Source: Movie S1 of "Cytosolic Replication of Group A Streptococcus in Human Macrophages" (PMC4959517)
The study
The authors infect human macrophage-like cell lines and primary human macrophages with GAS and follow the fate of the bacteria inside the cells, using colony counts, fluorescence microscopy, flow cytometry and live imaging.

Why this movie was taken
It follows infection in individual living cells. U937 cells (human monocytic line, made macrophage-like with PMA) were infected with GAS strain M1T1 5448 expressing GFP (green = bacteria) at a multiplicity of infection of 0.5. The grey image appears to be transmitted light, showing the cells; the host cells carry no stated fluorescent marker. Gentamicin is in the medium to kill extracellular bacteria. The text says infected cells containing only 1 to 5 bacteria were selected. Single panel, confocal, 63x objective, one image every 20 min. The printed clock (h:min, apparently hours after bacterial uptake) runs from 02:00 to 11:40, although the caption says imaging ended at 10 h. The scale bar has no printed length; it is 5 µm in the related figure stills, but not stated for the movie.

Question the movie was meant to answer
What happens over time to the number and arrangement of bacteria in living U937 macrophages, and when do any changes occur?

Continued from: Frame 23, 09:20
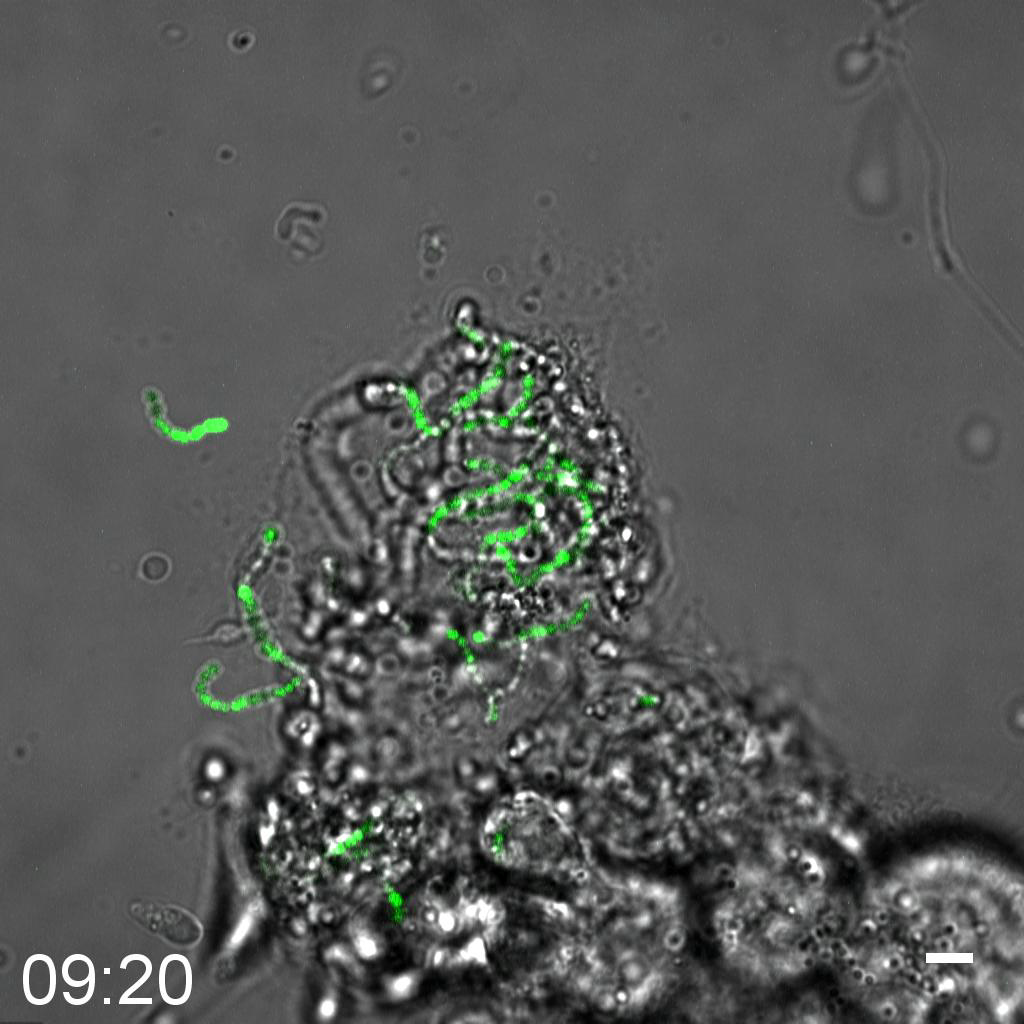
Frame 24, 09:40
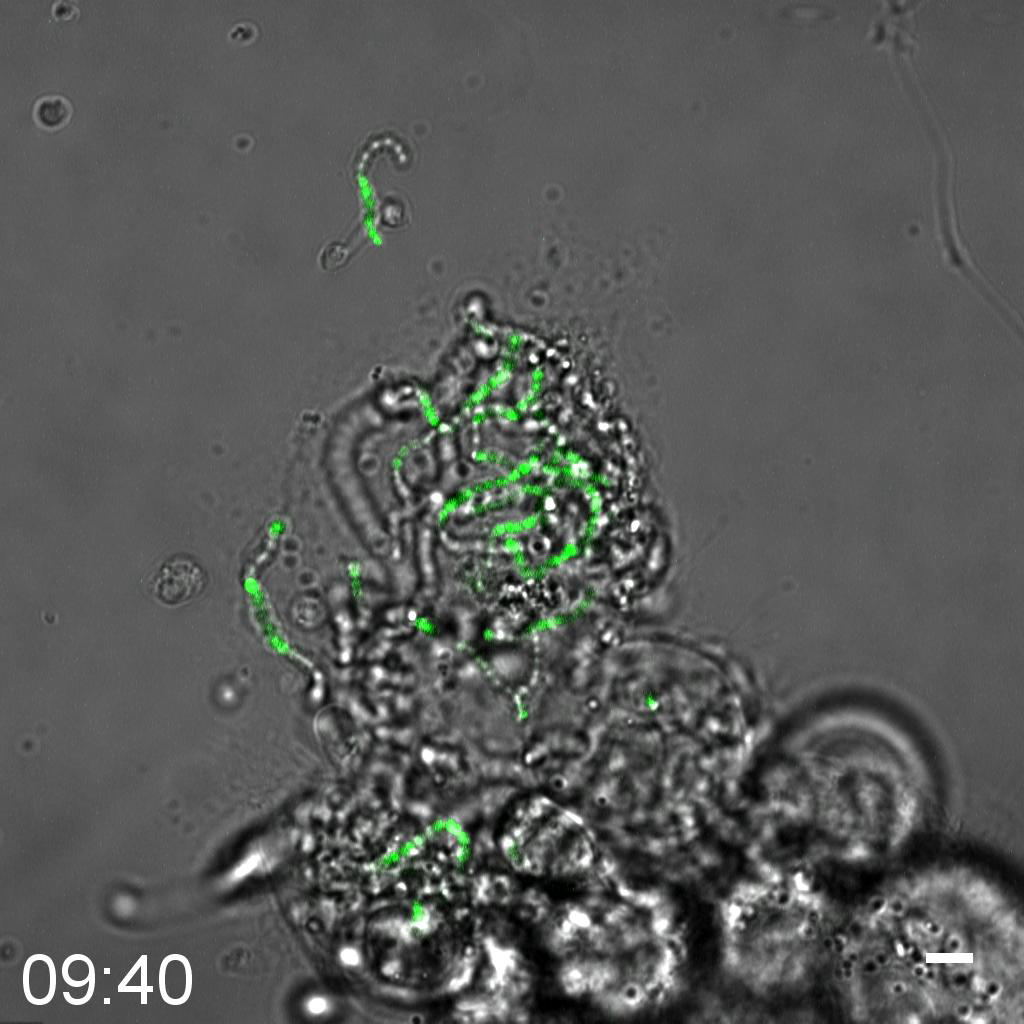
The macrophage is now mostly a collapsed remnant shedding GAS, with no visible recovery of its cytoplasm. Its granules remain, with out-of-focus chains arching between them, and the coil keeps its loops without clear growth, so residual cell material probably still holds it. The hooked chain beside the peripheral one has gone, most likely carried off by medium, while the peripheral chain keeps its place and bead pattern and is probably tethered. The distant free chain has also gone. A different-looking chain with small vesicles beside it now floats above the remnant; it could be either of these or come from elsewhere.

Half of that floating chain is beads with almost no GFP, as are the arms of a small V hanging below the coil, where one arm has dimmed since 09:20. This V lies higher than the one at 08:40 and may be a different pair of chains. Gentamicin acting on exposed cocci could cause the dimming, as could a slight focal change, and viability is untested.

In the neighbouring debris, a longer bent chain reappears, so defocus explains part of the loss I noted at 09:20. A neighbour farther away shows a smooth, clear dome, possibly a large bleb, without visible GFP.

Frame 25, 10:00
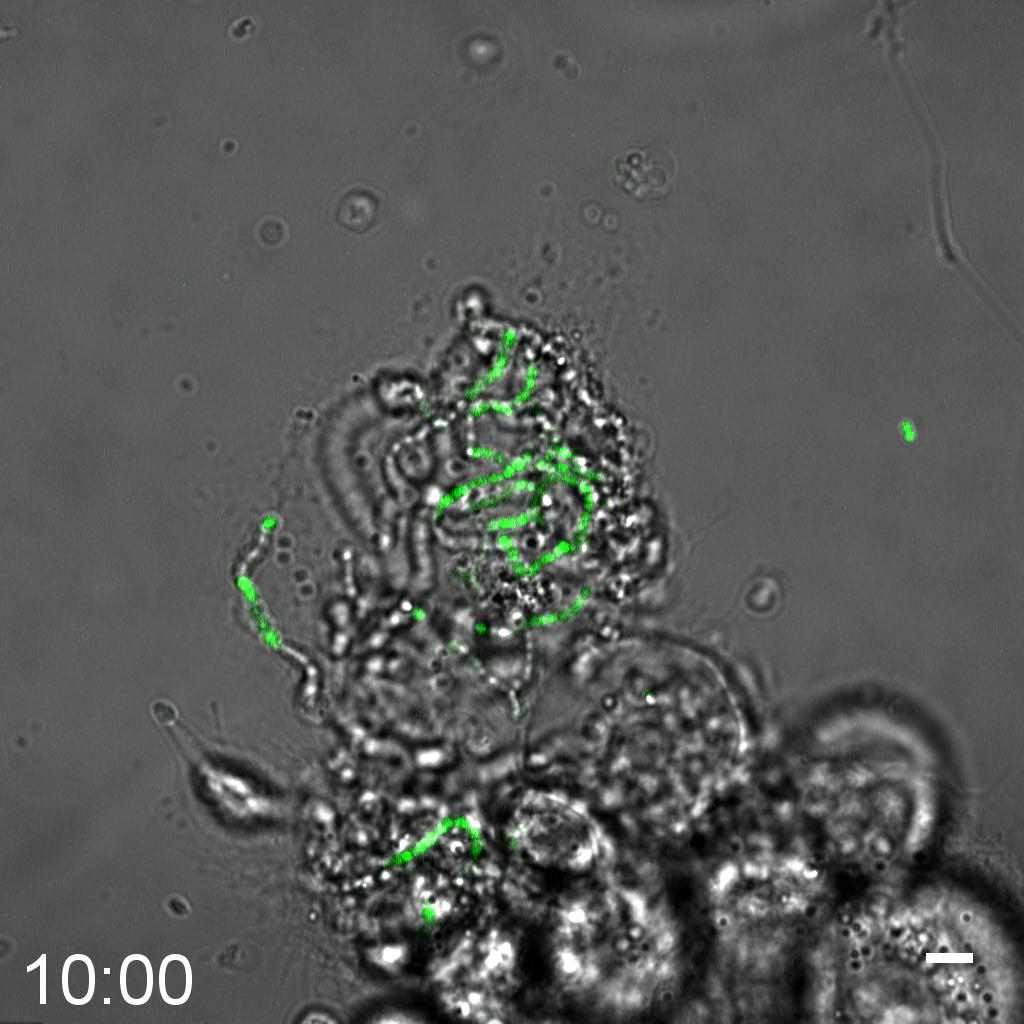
GAS growth in this macrophage has visibly stalled, while GFP dims in some chains outside the granular remnant. The coil keeps its loops and brightness without gaining cocci. In the collapsed half, a short bright chain and the curved one beside it are now mostly beads with little GFP, and the V has lost its bright tip. The beads remain in place, so these cocci have dimmed rather than left. Gentamicin reaching exposed cocci while cell material shields the coil is one explanation. However, fine fibres on the substrate have become sharper, and a confocal GFP slice is thinner than the transmitted-light image, so a small focal shift would dim chains at other heights while leaving their beads visible. The exposed peripheral chain keeps its bright segments, so exposure alone does not predict dimming.

The floating chain has gone and a bright pair or short group drifts elsewhere, its origin unseen. The neighbour nearest the remnant is rounder, with a clear margin, perhaps swelling; its GFP speck fades, giving no sign of growth there. The farther neighbour's dome persists without visible GFP.

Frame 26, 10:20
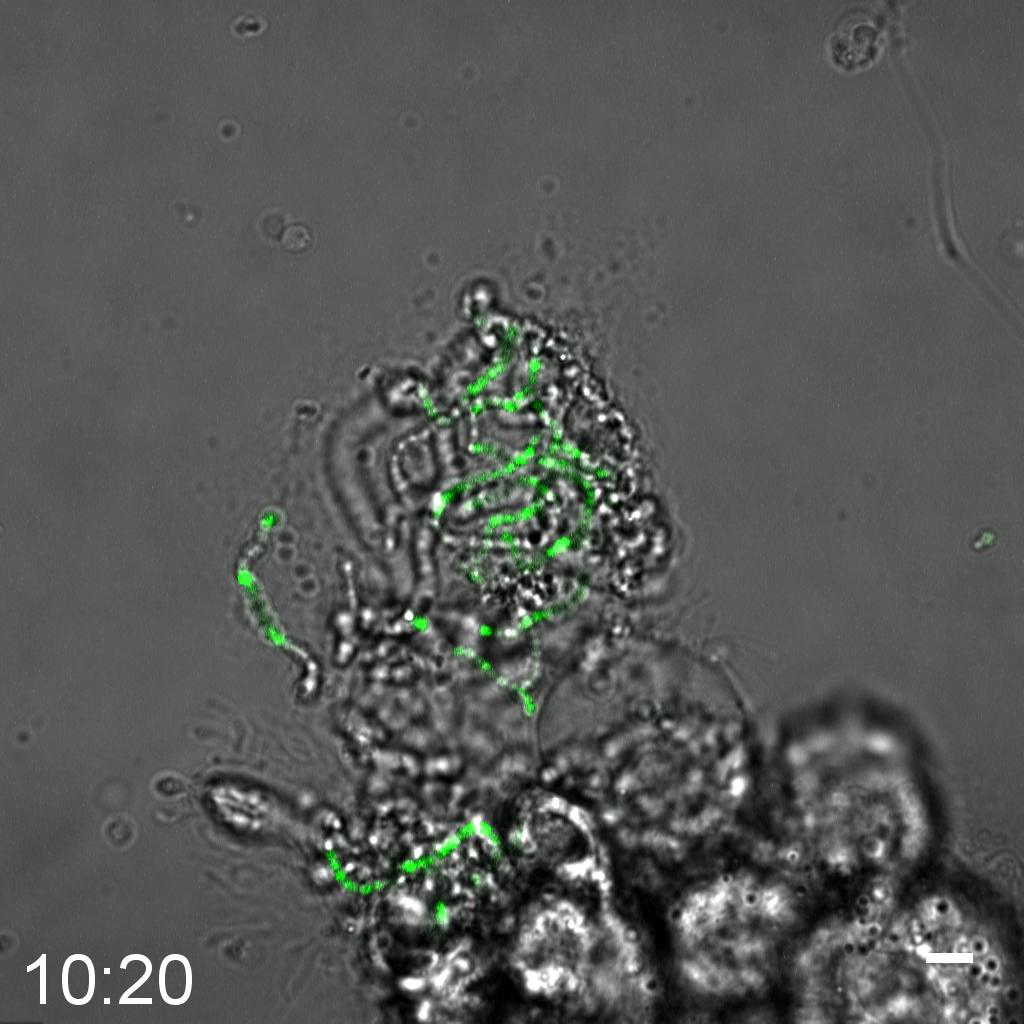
The neighbour touching the remnant now appears to be swelling and failing. A thin-walled, nearly clear dome fills its upper half, with granules confined below, much as the infected macrophage looked at 08:40. Water entering through a leaky membrane would do this, but its GFP speck is now barely visible, so GAS growth inside it is not the evident cause. Toxin from exposed GAS or death factors from the lysed host could reach it. In a companion movie, however, neighbours beside a lysed infected macrophage kept their cytosolic galectin-3 label for about seven hours, so neither imaging light nor contact with a remnant is always enough; the larger bacterial load here may matter, but that is a guess.

The GAS show no clear net growth. GFP returns along the V, including its tip, and in the short chain by the upper knob, while the lower coil dims. Fine retraction fibres stay sharp nearer the substrate. This exchange between chains fits a focal shift better than lasting GFP loss from exposed cocci, so gentamicin killing is not supported by it. In the adjacent debris, the chain now runs farther toward the elongated cell, too large a gain for division alone, so more of it has probably come into focus or unfolded.

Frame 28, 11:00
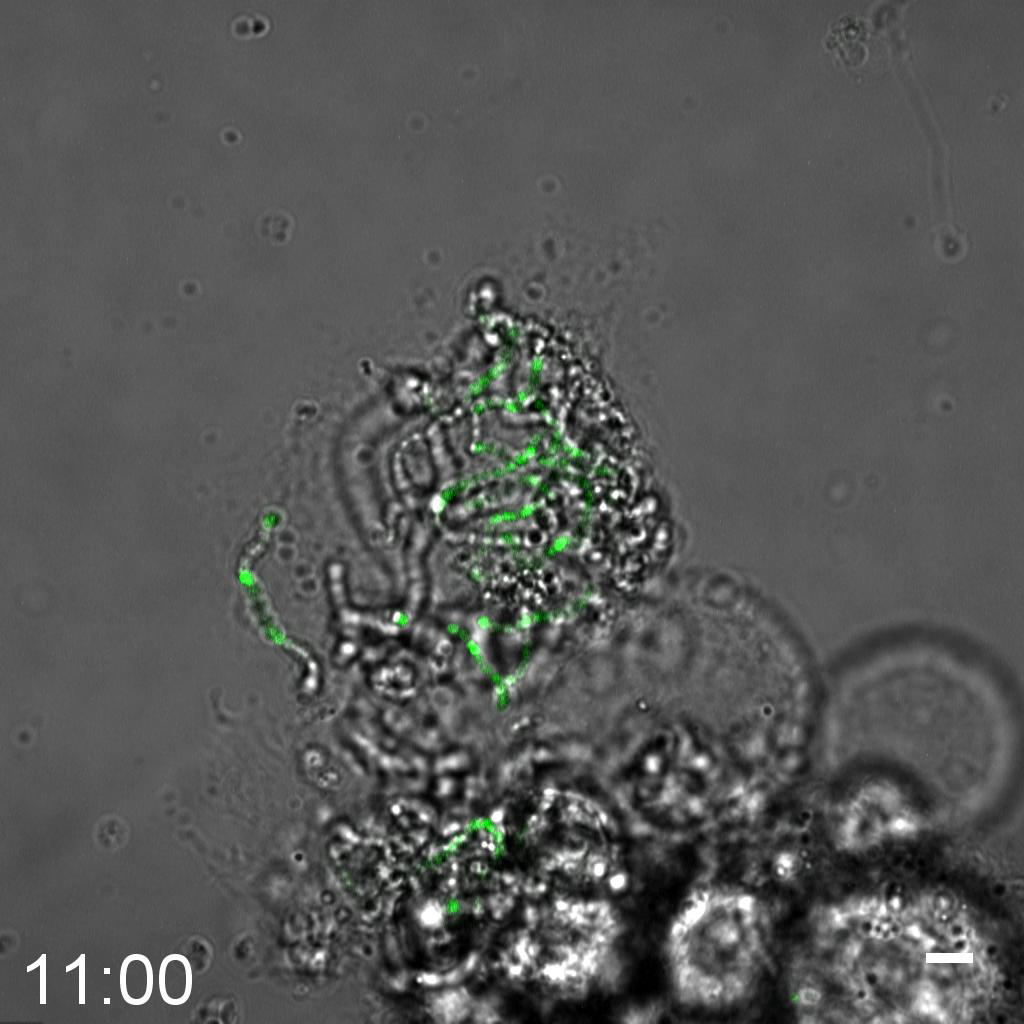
Failure continues in neighbours with no visible GAS filling them. In the one touching the remnant, the clear dome widens by 10:40 and again by 11:00, leaving its granules in a compact clump that may include the nucleus. The farther neighbour, which already had a smooth dome at 09:40, before the touching one, balloons fully by 11:00. Swelling therefore did not simply spread outward from the remnant. It fits water entry through leaky membranes, which streptolysin O from exposed GAS or factors from lysed cells could cause. The elongated cell by the debris also crumples into granular fragments, and a distant cell's long process shortens to a beaded end, so light or culture stress remains possible in this field.

The GAS show no net growth. The coil brightens at 10:40 and then dims while the V does the opposite, which again points to focus, with beads still in place. The debris chain steadily loses its outer half as the elongated cell collapses, through displacement, defocus or GFP loss.

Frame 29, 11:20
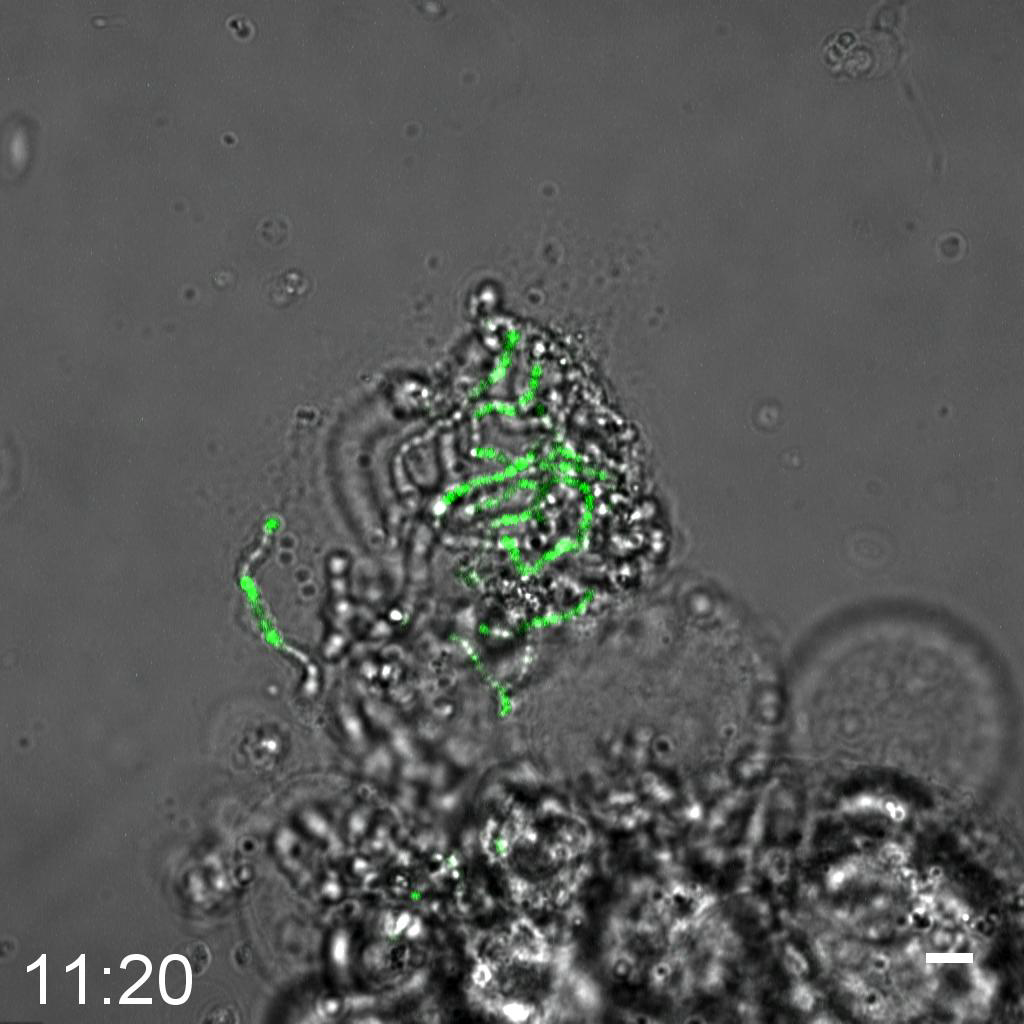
Neighbouring cells are still failing while the GAS population stays static. In the neighbour touching the remnant, the clear dome stops widening and its far margin draws in slightly. Its compact clump gives way to a loose band of granules, so the contents may be dispersing through a leaking cell, although the crowded cells beneath have also shifted. I can no longer support my suggestion that the clump held the nucleus. The second neighbour's balloon grows a little more, and a faint, thin-walled swelling now surrounds part of the debris. No visible GAS fill any of these swellings, so a shared toxin, factors from lysed cells, or culture stress remain the candidates.

The coil regains strong GFP along the same loops, as refocusing would produce, with no clear added cocci. The peripheral chain likewise keeps its length and bead pattern, which argues against division there. One V arm dims with its beads in place. The debris chain is reduced to specks, probably displaced or defocused as that cell mass rearranges. Retained GFP does not prove survival.

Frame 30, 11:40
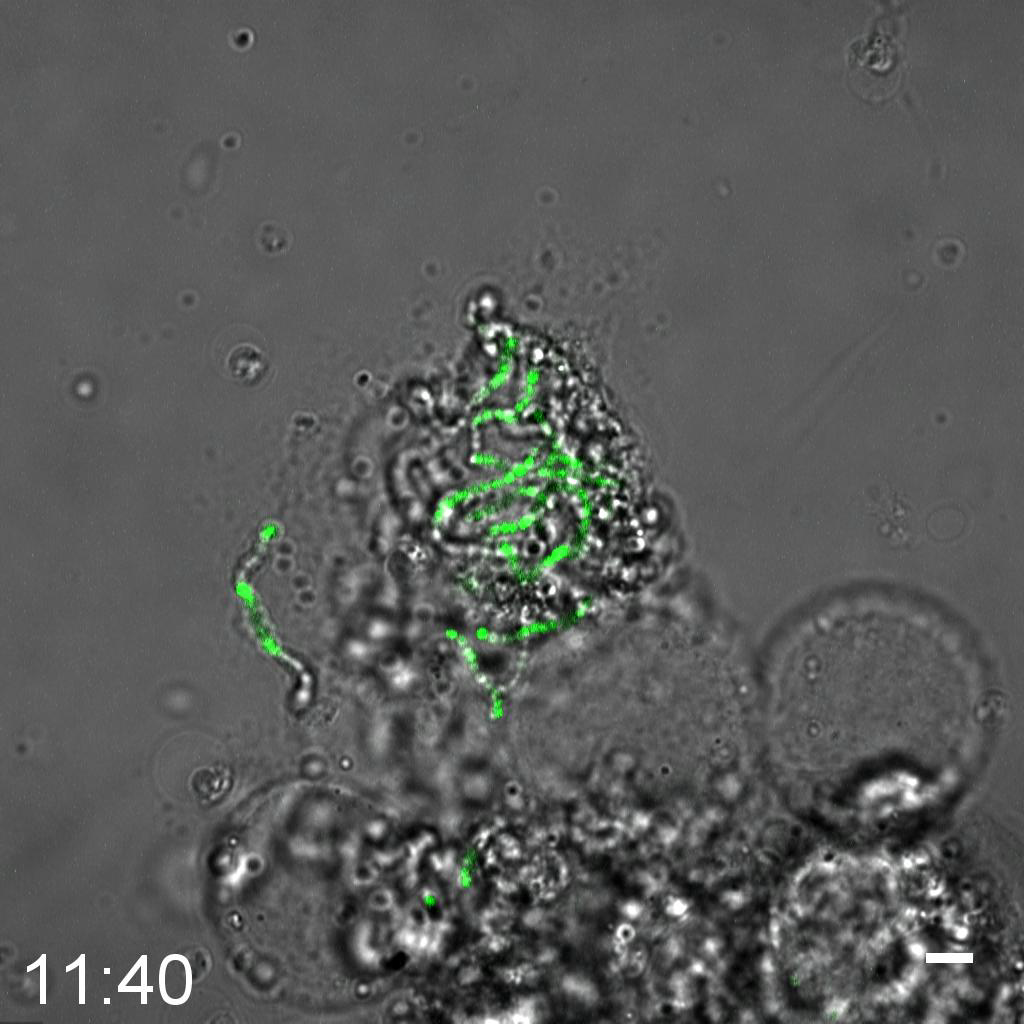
The neighbouring cells keep failing, while the GAS still show no clear net growth. The thin-walled swelling around the debris enlarges into a clear balloon with granules crowded to one side. The second neighbour's balloon is slightly larger, with its refractile contents confined to the base. Both fit water entering through leaky membranes. The first neighbour's dome has a fainter margin, from collapse or defocus. No visible GAS fill these swellings, so the trigger remains unresolved.

The coil and peripheral chain keep their courses and bead patterns. The V's dimmed arm regains GFP, as does a short chain in the debris, so focus explains those losses better than killing.

Over the whole movie, a few GAS groups in one living macrophage became extensive chains. GFP in focus rose about elevenfold from 04:20 to 07:00, a doubling roughly every 45 minutes if taken at face value. The chains then spread through the whole rounded cell by 08:00, but net growth after 07:00 could not be measured. The host failed between 08:20 and 09:20. From 09:40 the coil gained no clear cocci, perhaps through gentamicin exposure or loss of the host environment; bacterial survival and the cause of host death remain untested here.

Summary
Macrophages engulf GAS into phagosomes that should acidify and kill them, while gentamicin kills mainly bacteria outside. GAS can resist through M1 protein, which hinders phagosome maturation (PMC3325220), and streptolysin O, which perforates the phagolysosome membrane (PMC11237432). At 02:00 one spread, living macrophage held small GAS groups at about five sites. Until 03:20 it retracted and the GAS showed no net growth. From 03:40 to 04:20 a curl at one edge became a beaded chain, as streptococci do when they divide and stay attached, while the macrophage put its lamella out again. By 06:00 looping chains filled one side and lined a bulge. The macrophage rounded at 07:20, and by 08:00 chains ran through nearly the whole cell. The host then failed: its cytoplasm thinned at 08:20, ballooned at 08:40 and collapsed by 09:20, leaving some chains exposed. Afterwards the remaining chains kept their courses without clear growth, while neighbours swelled or fragmented until 11:40. Cytosolic growth fits, but the compartment, bacterial survival and the cause of death are untested in this cell.

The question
GAS numbers rise strongly in this macrophage, and the bacteria change from scattered dots and short chains (02:00) to one lengthening chain (04:20), looping chains on one side (06:00) and a network through the cell (08:00). Growth becomes visible between 03:40 and 04:20, although GFP in focus at 04:20 is only about 1.6 times that at 02:00, and is convincing by 05:20. GFP in focus rises about elevenfold from 04:20 to 07:00, roughly a doubling every 45 minutes, with focus as the main uncertainty. After the cell rounds at 07:20 net growth can no longer be measured, and the coil and peripheral chain are nearly unchanged between 09:40 and 11:40. The movie answers clearly that net multiplication occurs inside this living cell, but only partly when it stops and how much: single focal planes prevent counting, and one selected cell cannot show how common this is.

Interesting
First, one site appeared to start growing after a delay while weaker groups did not. This could reflect escape from one damaged phagosome. In the companion movie of another U937 cell, the first GAS were coated with galectin-3, a marker of damaged vacuoles, and the chains then lengthened mostly without that coat until the host lost its cytosolic label and ballooned. Growth outside the damaged vacuole therefore happens in this infection, but replication within vacuoles has also been reported (PMC3325220). Confidence is moderate for the delay and low for the cause here. Z-stacks with galectin-3 and LAMP1 reporters, comparing streptolysin O mutants, would test it.

Second, chains in the failed host contain cocci visible in transmitted light with little GFP, and the peripheral chain keeps this pattern from 09:40 to 11:40. The companion movie shows such beads too, some before its host lost the cytosolic label, so host lysis is not required. These cocci could be dead, leaky or poorly expressing GFP, or lie outside the thin GFP slice; dark-edged tubes in the remnant are probably chains far out of focus. Confidence is moderate for the pattern and low for its meaning. Viability dyes, z-stacks and timed gentamicin removal would help.

Third, neighbours balloon with clear domes from 09:40 to 11:40, the farther one before the one touching the remnant, and no GAS are seen filling them. Released toxin, host death factors, or light or culture stress could cause this. In the companion movie neighbours beside a lysed host kept their label to 11:40, so light or contact with a remnant is not always enough. Confidence is high for swelling and low for cause. Membrane-impermeant dye, uninfected imaged wells and streptolysin O or gasdermin D knockouts would separate these.

